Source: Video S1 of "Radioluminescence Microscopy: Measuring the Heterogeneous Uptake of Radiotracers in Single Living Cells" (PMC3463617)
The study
The authors grow living cells sparsely on a thin scintillator plate (CdWO4), which gives off light when a radiotracer decays nearby, and image that light with a sensitive camera to measure radiotracer in single cells.

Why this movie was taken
It is one of three time-lapse experiments on how cells handle FDG, a glucose analogue labelled with fluorine-18. MDA-MB-231 human breast cancer cells were deprived of glucose for 1 h, then FDG (5 µCi) was added to the medium and left there; imaging started a few minutes later. Left: radioluminescence in false colour, reporting radioactivity (no colour bar; blue is presumably low, red high). Right: brightfield of the same field. The methods say radioluminescence images were corrected for radioactive decay, with the first image as reference. One image pair every 6 min. The printed clock runs from 0h to 16h, although the text describes 8 h. The scale bar has no printed value (100 µm in the matching figure; unsure for the movie).

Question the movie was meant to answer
How does the radioluminescence signal at the cells and in the background behave over time with FDG in the medium, and is it alike in all cells?

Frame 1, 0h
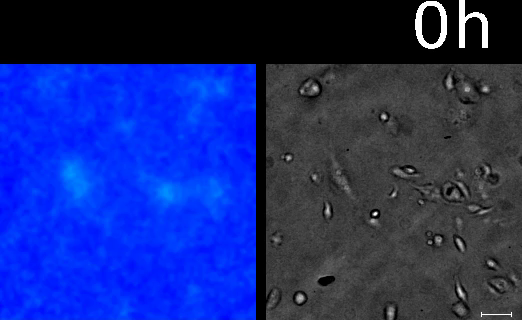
These MDA-MB-231 breast cancer cells take up glucose through GLUT transporters, largely GLUT1 in this line, and FDG enters by the same route. Hexokinase phosphorylates it to FDG-6-phosphate, which glycolysis cannot readily process further and which crosses the membrane poorly, so label builds up inside cells. Fluorine-18 emits positrons, and the scintillator converts their energy into light; the signal therefore reports total radioactivity near the plate, whether free or phosphorylated FDG, blurred beyond the cell's outline. An hour without glucose removes the main competitor for transport and phosphorylation. With FDG left in the medium, the test is whether cells rise above the background, for how long, and whether equally.

Minutes after FDG addition, uptake has probably just begun. Most of the field sits near the level of the surrounding medium, but faint excess already lies over the long, flattened cell left of centre and over a thin, spread cell beside the central cluster, with weaker hints around other cells in and near that cluster and at the upper right. Many compact, refractile cells show no clear excess; some may be poorly attached or dying, though brightfield alone cannot settle that. Differences between cells are thus present from the start: the contrast is small, but the two clearest cells already exceed the scatter in cell-free areas severalfold.

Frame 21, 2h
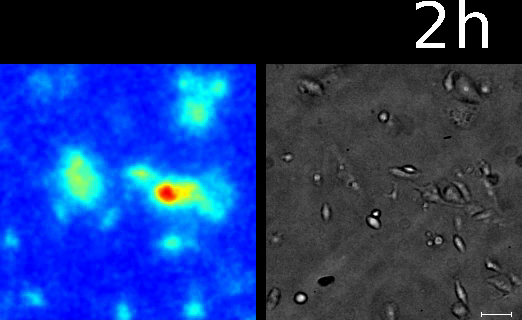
Over the first two hours, many cells accumulate FDG well above the surrounding medium, while the background stays flat or falls slightly. In other cells, GLUT-mediated exchange equilibrates within minutes, so this long, steady rise points to hexokinase trapping label as FDG-6-phosphate, though total radioactivity cannot show that directly.

The cells differ strongly. The thin, spread cell beside the central cluster climbs fastest and becomes the strongest source. Its neighbours, the long flattened cell left of centre and the upper-right group, including its granular, flat cell, reach intermediate levels, and some gains slow in the second hour. The flattened cell's outline fades in brightfield as it apparently thins, yet it keeps its label. The isolated round cell near the top shows no clear excess of its own; a very weak source is centred instead on a small, thin body pressed against its side. Some other compact cells do take up label, so rounding alone does not predict uptake. Differences in transporter or hexokinase activity, cell volume and viability probably contribute. Blur in the cluster prevents assigning every signal to one cell.

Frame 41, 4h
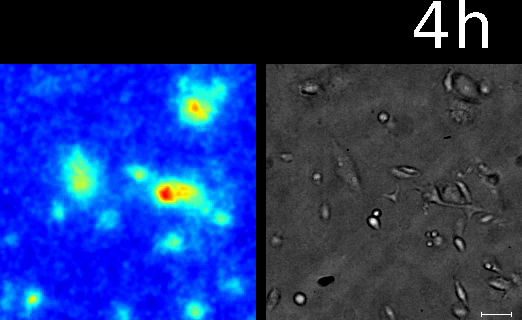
FDG handling now diverges: some MDA-MB-231 cells keep gaining label while others level off or lose a little. The granular, flat upper-right cell rises throughout and becomes the second-strongest region, and a round, refractile cell at lower left climbs late, so rounding does not exclude uptake. The spread cell beside the central cluster peaks near 3 h, then eases. The long flattened cell gains modestly, then returns near its 2 h level, while the isolated round cell near the top still shows no excess.

A plateau implies that entry and trapping are nearly balanced by loss, probably through FDG-6-phosphate dephosphorylation and exit via GLUTs, or that hexokinase is slowing. The background stays low, though decay correction increasingly amplifies noise, so small declines are tentative.

The flattened cell's spindle outline is visible again, so its earlier fading was temporary. The central cluster extends a long, thin process, and a compact cell at its right edge becomes a distinct source.

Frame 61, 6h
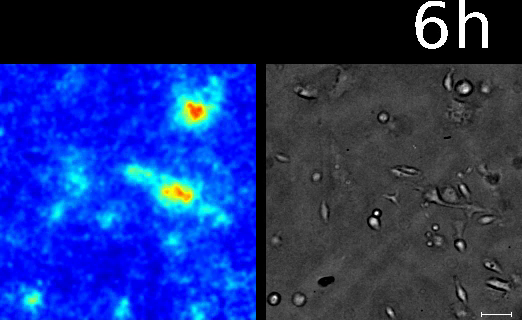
Label retention now separates these cells more than uptake does: several are losing tracer although FDG remains in the medium. The long flattened cell left of centre loses about half of its excess, falling fairly steadily to a fainter, patchy signal, while its outline fades until little but granules can be seen. Loss must now exceed entry plus trapping, perhaps through FDG-6-phosphate dephosphorylation, failing ATP supply to hexokinase, or a leaking membrane. In the companion washout movie the same line loses about half its label in roughly 1.5 h, so leakiness need not mean death.

Just above the granular cell, a large oval cell rounds up within about 12 minutes near 5.6 h, and over the next half hour its excess falls to less than half. A gain from compaction would have gone the other way, so it probably releases or leaks label. This could be a stressed or dying cell, or mitotic entry; no division is visible. A cell at the lower-left edge also rounds near 5 h as its weaker excess fades.

The granular cell keeps rising and now rivals the central cluster, whose former peak at the spread cell eases, leaving its maximum farther right. Weaker cells below the cluster and at the upper left also decline, though decay correction adds noise.

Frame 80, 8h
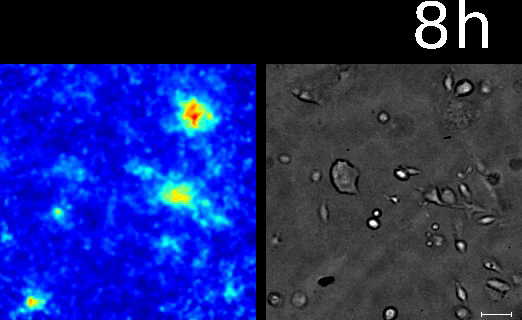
Tracer loss spreads to more cells, while shape shows that the flattened cell left of centre had not disappeared. It stays nearly invisible until about 7.5 h, then retracts from a broad, very thin sheet into a compact, thick-edged body, through actomyosin contraction or failing adhesion. Its weak FDG signal does not brighten as it compacts, so thin spreading alone cannot explain the earlier decline; label was probably lost.

Near 7 h, part of the spindle-shaped source just left of the central cluster rounds into a refractile body, and its signal roughly halves over the next hour. The larger member of the refractile pair below it throws out irregular blebs near 7 h, then becomes a bright, compact sphere, and a cell at the bottom edge rounds; both lose most or all of their excess. Stress or dying could couple rounding to failed trapping. The labelled lower-left cell does the opposite: already round at the start, it loses refractility and flattens while its label rises slightly. The granular upper-right cell stays strongest, whereas the central cluster eases late.

The oval cell above the granular cell becomes egg-shaped but stays compact and refractile without dividing, and its excess is now near background. By 8 h only about 5% of the fluorine-18 remains, so weak signals are uncertain.

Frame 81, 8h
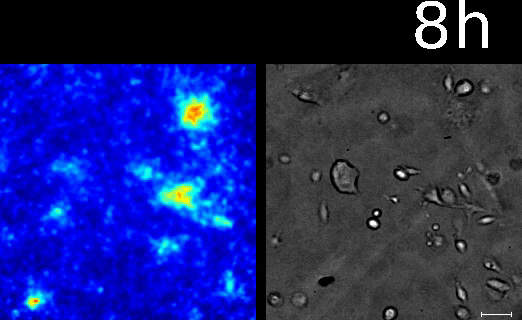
No new uptake, loss or shape change stands out over this last step, so the cells appear to be holding the unequal label distribution they have already reached. Their outlines are essentially unchanged in brightfield, including the retracted, thick-edged cell left of centre. The apparent brightening of the central cluster is within frame-to-frame count noise, which decay correction amplifies.

What recurs is more informative. The granular upper-right cell, the central cluster and the round lower-left cell remain strong, while the slender cell below the retracted one keeps a weaker focus. The retracted cell and the refractile spindle cell beside the cluster still show faint excess, so their tracer loss is probably incomplete. The isolated round cell near the top and the round neighbour of the labelled lower-left cell remain near background. Shape and access to the same medium therefore do not set label content; differences in transport, trapping, retention or viability probably do.

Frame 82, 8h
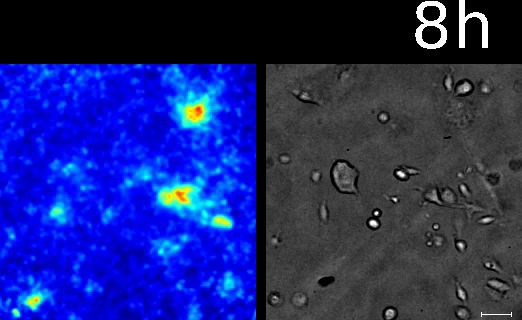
The labelled cells keep most of their unequal FDG content, and their shapes do not change over this single step. A faint, thin line running from the cluster's right side up toward the granular cell, and the pale process of the small cell below the cluster, look the same as in the preceding images and were both visible well before 8 h. They are therefore lasting features rather than new protrusions: stable processes, or the margin of a very thin sheet.

The lens-shaped, refractile cell at the cluster's right edge shows the clearest signal gain. Continued trapping of residual FDG could explain it, but one frame with so few remaining counts cannot establish renewed uptake. The faint excess over the retracted cell and the refractile spindle cell looks weaker and patchier, which fits slow loss but also noise. The slender cell below the retracted one holds its focus, and the granular and lower-left cells remain labelled.

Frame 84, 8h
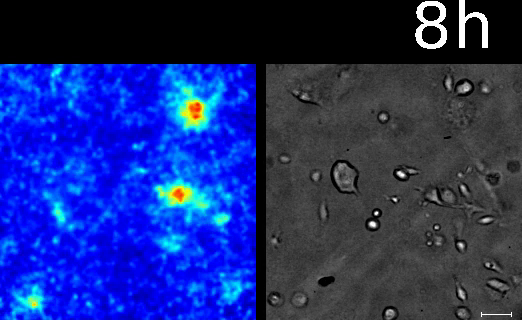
The cells mostly hold their unequal FDG content over these roughly 12 minutes, and the strongest two sources, the granular upper-right cell and the central cluster, remain well above the medium. Their persistence fits label still trapped as FDG-6-phosphate, perhaps topped up by residual FDG, although total radioactivity cannot separate the two.

The lens-shaped cell at the cluster's right edge dims in successive images while keeping its shape and position. Its earlier gain therefore now looks more like count noise than renewed uptake. The lower-left cell's small fluctuations are also within noise, so rapid tracer loss is not established there either. The slender cell below the retracted one keeps a weak signal stretched along its own axis, which supports a real cellular source.

Brightfield shows no division or new rounding, and the pale process below the cluster and the line toward the granular cell both persist. In the refractile pair, the larger member's bright core begins to shrink inside a paler rim, perhaps the start of swelling as its volume control fails.

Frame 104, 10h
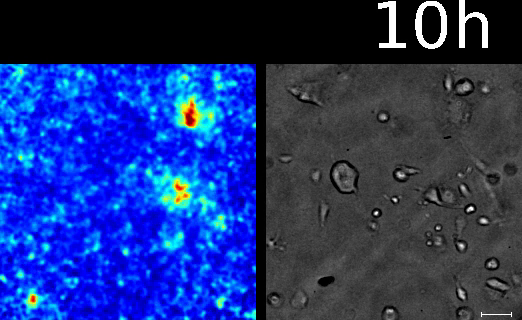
The strongest FDG-labelled cells keep their unequal content, while label runs out elsewhere. The granular upper-right cell shows no sustained loss, and the lower-left cell and the slender cell below the retracted one, although they flicker from image to image, average much as before. The central cluster declines by roughly a third, and the retracted cell reaches background by about 9 h. Trapped FDG-6-phosphate probably accounts for what remains. Only about 2% of the fluorine-18 is left, so the speckled background and sharp single peaks fit amplified count noise.

In the refractile pair below the spindle cell, the larger member swells for about an hour, its bright core shrinking inside a pale rim, then collapses to a faint body near 9.5 h. Swelling followed by sudden collapse suggests that the membrane failed; its label had already nearly gone. Near 10 h, a bright, compact body forms along the process on the cluster's right side as the far part of that process is lost, suggesting contraction. An elongated lower-right cell also rounds near 9.5 h; this could be mitotic entry or weakening adhesion, but no division is resolved. Meanwhile, the labelled lower-left cell spreads from a disc into a tapered outline while its neighbour stays round, so a strong source can still be remodelling its adhesions.

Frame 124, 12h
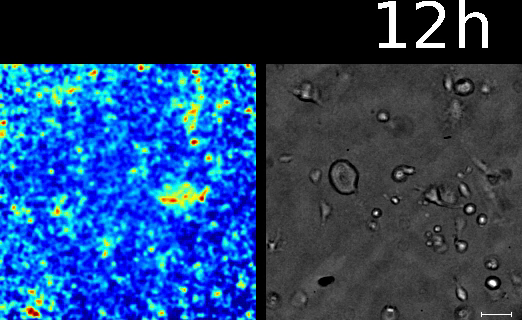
The granular upper-right cell, until now the strongest source, loses a large part of its FDG. Averaged over neighbouring images, its excess drops by about a third between roughly 10.4 and 11 h and is about half its earlier level by 12 h, while the central cluster and the lower-left cell show no matching step. The cell also contracts into a narrower patch, which should concentrate rather than dilute label, so real loss is likely. Failing ATP supply to hexokinase, dephosphorylation or a leaking membrane could cause it.

With about 1% of the fluorine-18 left, single images remain unreliable. The final elongated signal along the cluster is not evidence of renewed uptake or of label moving between cells, and isolated peaks away from cells are probably decay-amplified counts.

Soon after 11 h, an elongated lower-right cell rounds within about 6 minutes into a bright, refractile body and stays round. The lens-shaped cell right of the cluster rounds minutes later. Mitotic rounding or failing adhesion could explain this; no division is visible. Both had weak excess that fades toward background over the following hour, tentatively linking rounding to tracer loss again.

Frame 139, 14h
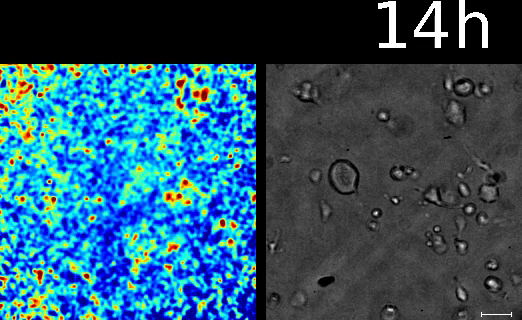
FDG retention is now close to unreadable in any single image, because only about 0.5% of the fluorine-18 remains and decay correction multiplies counting noise and any camera offset. Averaged over neighbouring images, though, the granular cell, the lower-left cell, the central cluster and the slender cell still exceed their surroundings, so some label is probably still trapped there. The central cluster stands out best near 12.5 h. Areas without cells reach the same level in single images, and the rising, uneven background is probably not FDG leaving the cells.

Shape still reports cell behaviour. Near the right edge, just before 13 h, a cell previously almost too thin to see draws in: its edge appears within about 6 minutes and it is a compact, polygonal body within about half an hour, probably by actomyosin contraction or failing adhesion, without a sustained signal. The granular cell gains a sharper, thicker edge, consistent with further contraction. Beside the round part of the refractile spindle cell, the tapered part breaks up into small, round lumps after 13 h, perhaps dying blebs. The bright lower-right cell stays round but begins to lose refractility, more than two hours after rounding and without resolved division, weakening the case for normal mitosis.

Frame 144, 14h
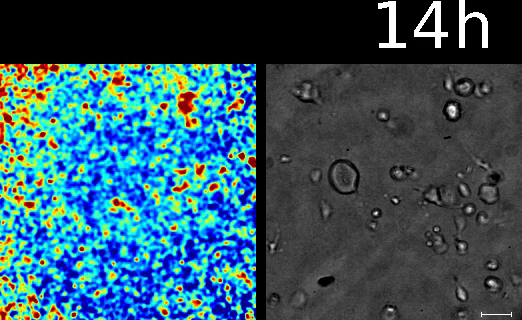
The granular upper-right cell finishes its long contraction by rounding up. Over the first 12 minutes its outline draws in only slightly, then within about another 12 minutes it passes through a compact, thick-edged shape to a small, refractile sphere with an uneven margin. Actomyosin tension pulling against released adhesions probably drives this. Mitotic entry, detachment or early death are all possible; the hours of prior contraction make stress plausible, and no division is visible.

This cell still holds FDG. Its signal gathers from scattered peaks into a compact patch that recurs over the cell in successive images, several times above the scatter in cell-free areas. The same trapped label in a smaller footprint could sharpen the peak without new uptake, though amplified noise contributes. Persistent label suggests that the membrane has not fully ruptured, since FDG-6-phosphate should then leak out.

The central cluster gives only weak, shifting peaks, and other cells barely change shape.

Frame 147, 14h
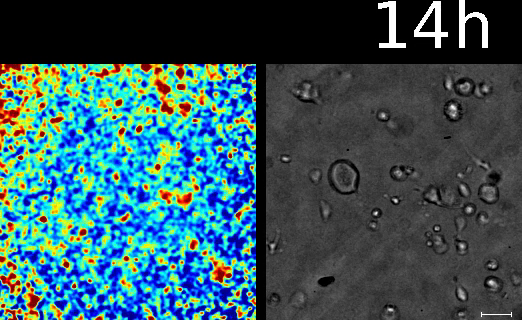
The newly rounded granular cell begins to change its surface, probably by blebbing. It stays a bright, smooth-centred sphere for about 6 minutes, then its refractile core dims and its margin becomes broader and knobbly over the next 12. Actomyosin pressure can push membrane out where it detaches from the cortex. After hours of contraction, early death is a reasonable guess, but detaching and mitotic cells also bleb, and no division or fragmentation is visible.

Its compact FDG patch breaks into scattered peaks within one image. Averaged over the cell, the excess weakens but stays about three times the scatter in cell-free areas, so much of its label is probably still inside. A leaking membrane could be releasing FDG-6-phosphate, but amplified noise could produce a dip of this size.

The central cluster fades, then shows paired peaks again without changing shape, which hints at residual label rather than renewed uptake. Other cells, including the retracted one, hold their outlines.

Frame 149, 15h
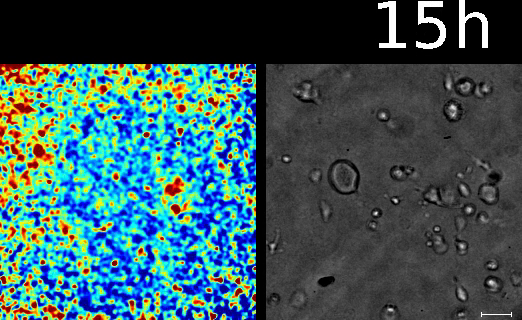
The central cluster probably still holds a trace of trapped FDG, while its cells barely move. Its signal weakens and then returns as two compact peaks within 12 minutes, far too erratic for GLUT transport or hexokinase to explain with about 0.3% of the fluorine-18 left. What argues for residual FDG-6-phosphate is that the excess keeps returning to the same cells. The peaks' height means little, since cell-free areas toward the left and top edges reach similar levels.

The rounded granular cell keeps its bright core and knobbly margin without fragmenting or spreading again, so its blebbing does not progress visibly over these minutes; death, detachment and arrest in mitosis all remain possible. Averaged over the cell, its FDG excess is still present but smaller in each image, which could be the start of tracer loss or noise. A patch near the lower-right cells breaks up and vanishes just as quickly, so it was probably not stable cellular label. The retracted cell holds its outline without a clear excess.

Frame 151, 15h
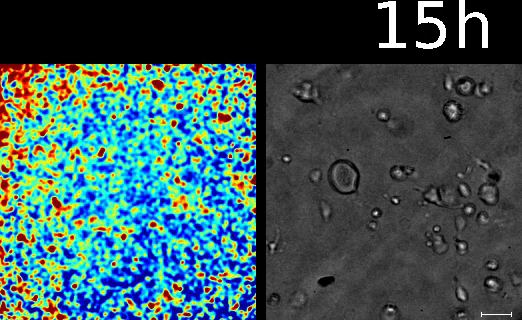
The rounded granular cell appears to lose the last of its detectable FDG. Its averaged excess, still above the surroundings at the start, falls to background within about 12 minutes while it keeps its bright core and beaded margin. A membrane beginning to leak FDG-6-phosphate would explain a loss this fast in a blebbing cell, but with so few counts three images cannot prove it. Its knobs look slightly sharper, so blebs probably persist or turn over slowly, though a small focus shift could do the same. It neither fragments, divides nor respreads.

The central cluster's signal also drops, without any matching change in its cells. Two compact peaks stay over the cluster for about 6 minutes, then shrink within one image to a weak patch in the same place. Gradual dephosphorylation or exit through GLUTs would hardly empty several cells together so fast, and no cell swells or collapses, so a counting fluctuation is likelier here. The weak remaining patch is compatible with residual label, yet cell-free areas toward the left and top edges are brighter. The retracted cell holds its shape.

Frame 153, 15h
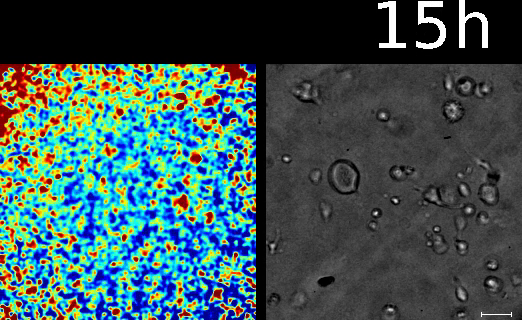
The central cluster again rises above its surroundings, probably because it still holds a little trapped FDG-6-phosphate. Its weak patch strengthens within one image to a compact peak that is still there in the next, although neighbouring images share counts and are not independent. The cells' bodies and thin process do not move. Recovery this fast supports reading the earlier drop as a counting fluctuation rather than tracer loss, and the rise is not evidence of renewed uptake. The cell-free top corners brighten too, which fits a decay-amplified camera offset better than FDG returning to the medium.

The rounded granular cell is still reworking its surface. Its bright core gives way to a spoked, star-like texture inside a darker rim, and the marginal knobs become less distinct. Blebs may be retracting, or the cortex folding as the cell contracts, but a small focus shift could contribute. It neither divides nor fragments. Unlike the cluster, it does not recover its FDG excess: the cell averages at background, and a peak beside it is no stronger than peaks away from cells. The retracted cell and other neighbours hold their shapes.

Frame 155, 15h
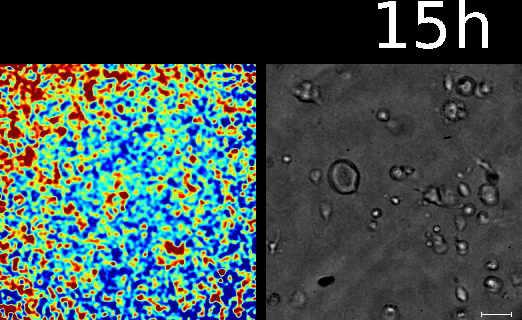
The rounded granular cell is blebbing again, and more strongly. Its star-like surface gives way within about 6 minutes to a lopsided body with a broad bulge on one side and small knobs elsewhere, and by 12 minutes the bulge is a distinct rounded lobe. A small pale body also appears just outside the opposite margin, possibly a shed bleb. Cortical tension probably drives cytoplasm out where the membrane has come off the actin cortex. Dying is a reasonable guess after the long contraction, but two lobes could also suggest an uneven division. No cleavage furrow or separate daughter cell is clear, and the cell shows no FDG excess.

The central cluster's peak shrinks and then is lost in the noise while its cells stay put, so a counting fluctuation remains likelier than tracer loss. A patch appears over the small cells below it and lasts two images; because neighbouring images share counts this is weak evidence of label, and cell-free areas toward the left and top edges are as bright or brighter. The retracted cell is unchanged.

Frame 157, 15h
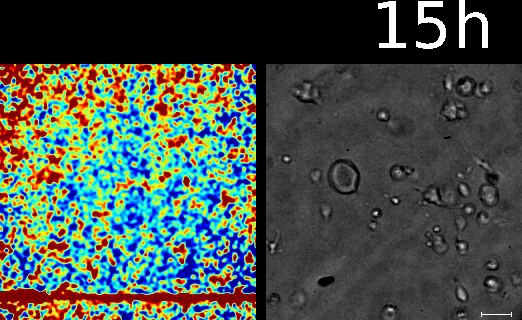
The rounded granular cell is now shedding material: the small pale body beside it moves steadily away over about 12 minutes, while its ring of small knobs gives way to a jagged, lumpy outline around a bright core with the side lobe still attached. Blebs that swell, merge, retract and occasionally pinch off under cortical tension would explain this. Breaking up during cell death is a reasonable guess, and no furrow supports division. The cell shows no FDG excess, in keeping with a body that has leaked its label.

The band of very high signal across the bottom of the field is almost certainly not tracer. It appears within one image and remains in the next, nearly straight across cells and cell-free areas alike, with no counterpart in brightfield; a camera fault or stray particle track, amplified by decay correction, is likelier.

The patch over the small cells below the central cluster shrinks and disappears while those cells stay put, which weakens the case for trace label there. The cluster itself shows no clear excess, and the retracted cell keeps its shape.

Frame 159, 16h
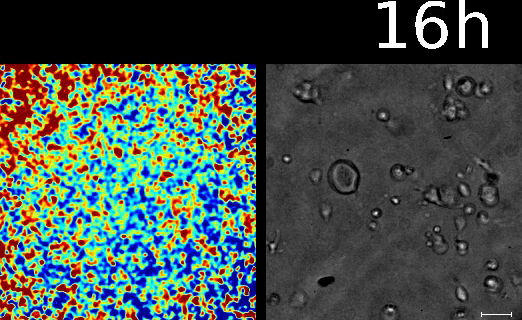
The rounded granular cell carries its surface breakdown further: over about 12 minutes its bright core dims and divides into several small lobes, while the side lobe stays attached and further small pale bodies lie free beside it. Blebbing passing into fragmentation during cell death would explain this, and no furrow supports division.

FDG can no longer be read in any cell in these images. With about 0.2% of the fluorine-18 left, neither this cell, the central cluster nor the retracted cell rises above the speckle, while the cell-free upper-left corner is among the brightest areas. Real cellular label may remain, undetected.

The bottom band thins and breaks, then disappears within one image while nearby cells stay put, confirming that it was not tracer. Its lifetime of three images matches a running average over about three, so neighbouring images share counts and a peak lasting two or three of them counts as a single observation.

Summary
MDA-MB-231 cells import FDG through GLUTs. Hexokinase converts it to FDG-6-phosphate, which leaves poorly, so label accumulates. The movie reports only total radioactivity, so trapping is inferred. Excess signal was faint at 0h and rose over many cells by 2h. By 4h the cells had diverged: the spread cell beside the central cluster peaked near 3h, while the granular upper-right cell kept rising. The long flattened cell lost about half its excess by 6h, retracted into a compact body near 7.5h and reached background by 9h. An oval cell rounded near 5.6h and lost most of its label soon afterwards. At 8h the granular cell, central cluster and lower-left cell remained strong. The granular cell lost about half its excess between 10.4 and 12h. By 14–16h decay correction, with about 0.5–0.2% of the fluorine-18 left, had amplified noise and probably camera offset until single images were unreadable, though averages of several images still showed the strongest sources. The granular cell rounded up just after 14h, blebbed, fell to background near 15h, then became lobed and shed small bodies by 16h. No division was resolved.

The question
Partly answered. Cells behaved differently: many rose above the medium within 2h, then some kept gaining, some levelled off and others lost label with FDG still present, while some showed no clear excess. The 0h and 8h frames show this best, with the intermediate 2–6h notes giving the timing. The background stayed low and flat, or fell slightly, early on. Its speckling by 12h and edge-weighted rise at 15–16h are probably artefact, not FDG returning to the medium. Individual sources are blurred in the cluster, and without a colour bar absolute rates cannot be measured. The number of images and the stated 6 min interval agree with the printed clock, so 16 real hours is likelier; the 8 h in the text may be the part analysed.

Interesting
First, the flattened cell lost tracer before it retracted, with FDG still present. Its hexokinase or ATP supply may have failed, FDG-6-phosphate may have been dephosphorylated, or its membrane may have leaked. In the companion washout movie this line loses about half its label in roughly 1.5 h, so loss need not mean death. I am moderately confident of the order, not the cause. ATP and viability reporters alongside FDG, with washout and GLUT inhibition, would help.

Second, the strongly labelled granular cell lost half its label while contracting, then rounded, blebbed and lost the rest. This could be death after sustained stress, including radiation dose from its own tracer. The shape sequence is firm and the first loss fairly secure; the final loss rests on few counts, and any link to uptake is a guess from one cell. Caspase and DNA dyes, with non-radioactive FDG controls, could test it.

Third, being round did not predict label, but becoming round often went with losing it. The oval cell, a lower-left edge cell, a bottom-edge cell and the blebbing member of the refractile pair all lost label around the time they rounded or blebbed, whereas the lower-left cell, round from the start, gained label and then flattened. The isolated round cell near the top never showed a clear excess of its own. The pattern is moderately secure early on and tentative after 11h; its cause is unknown. Annexin V, propidium iodide, a cell-cycle reporter and subsequent GLUT1/hexokinase staining would separate failing viability from mitosis.

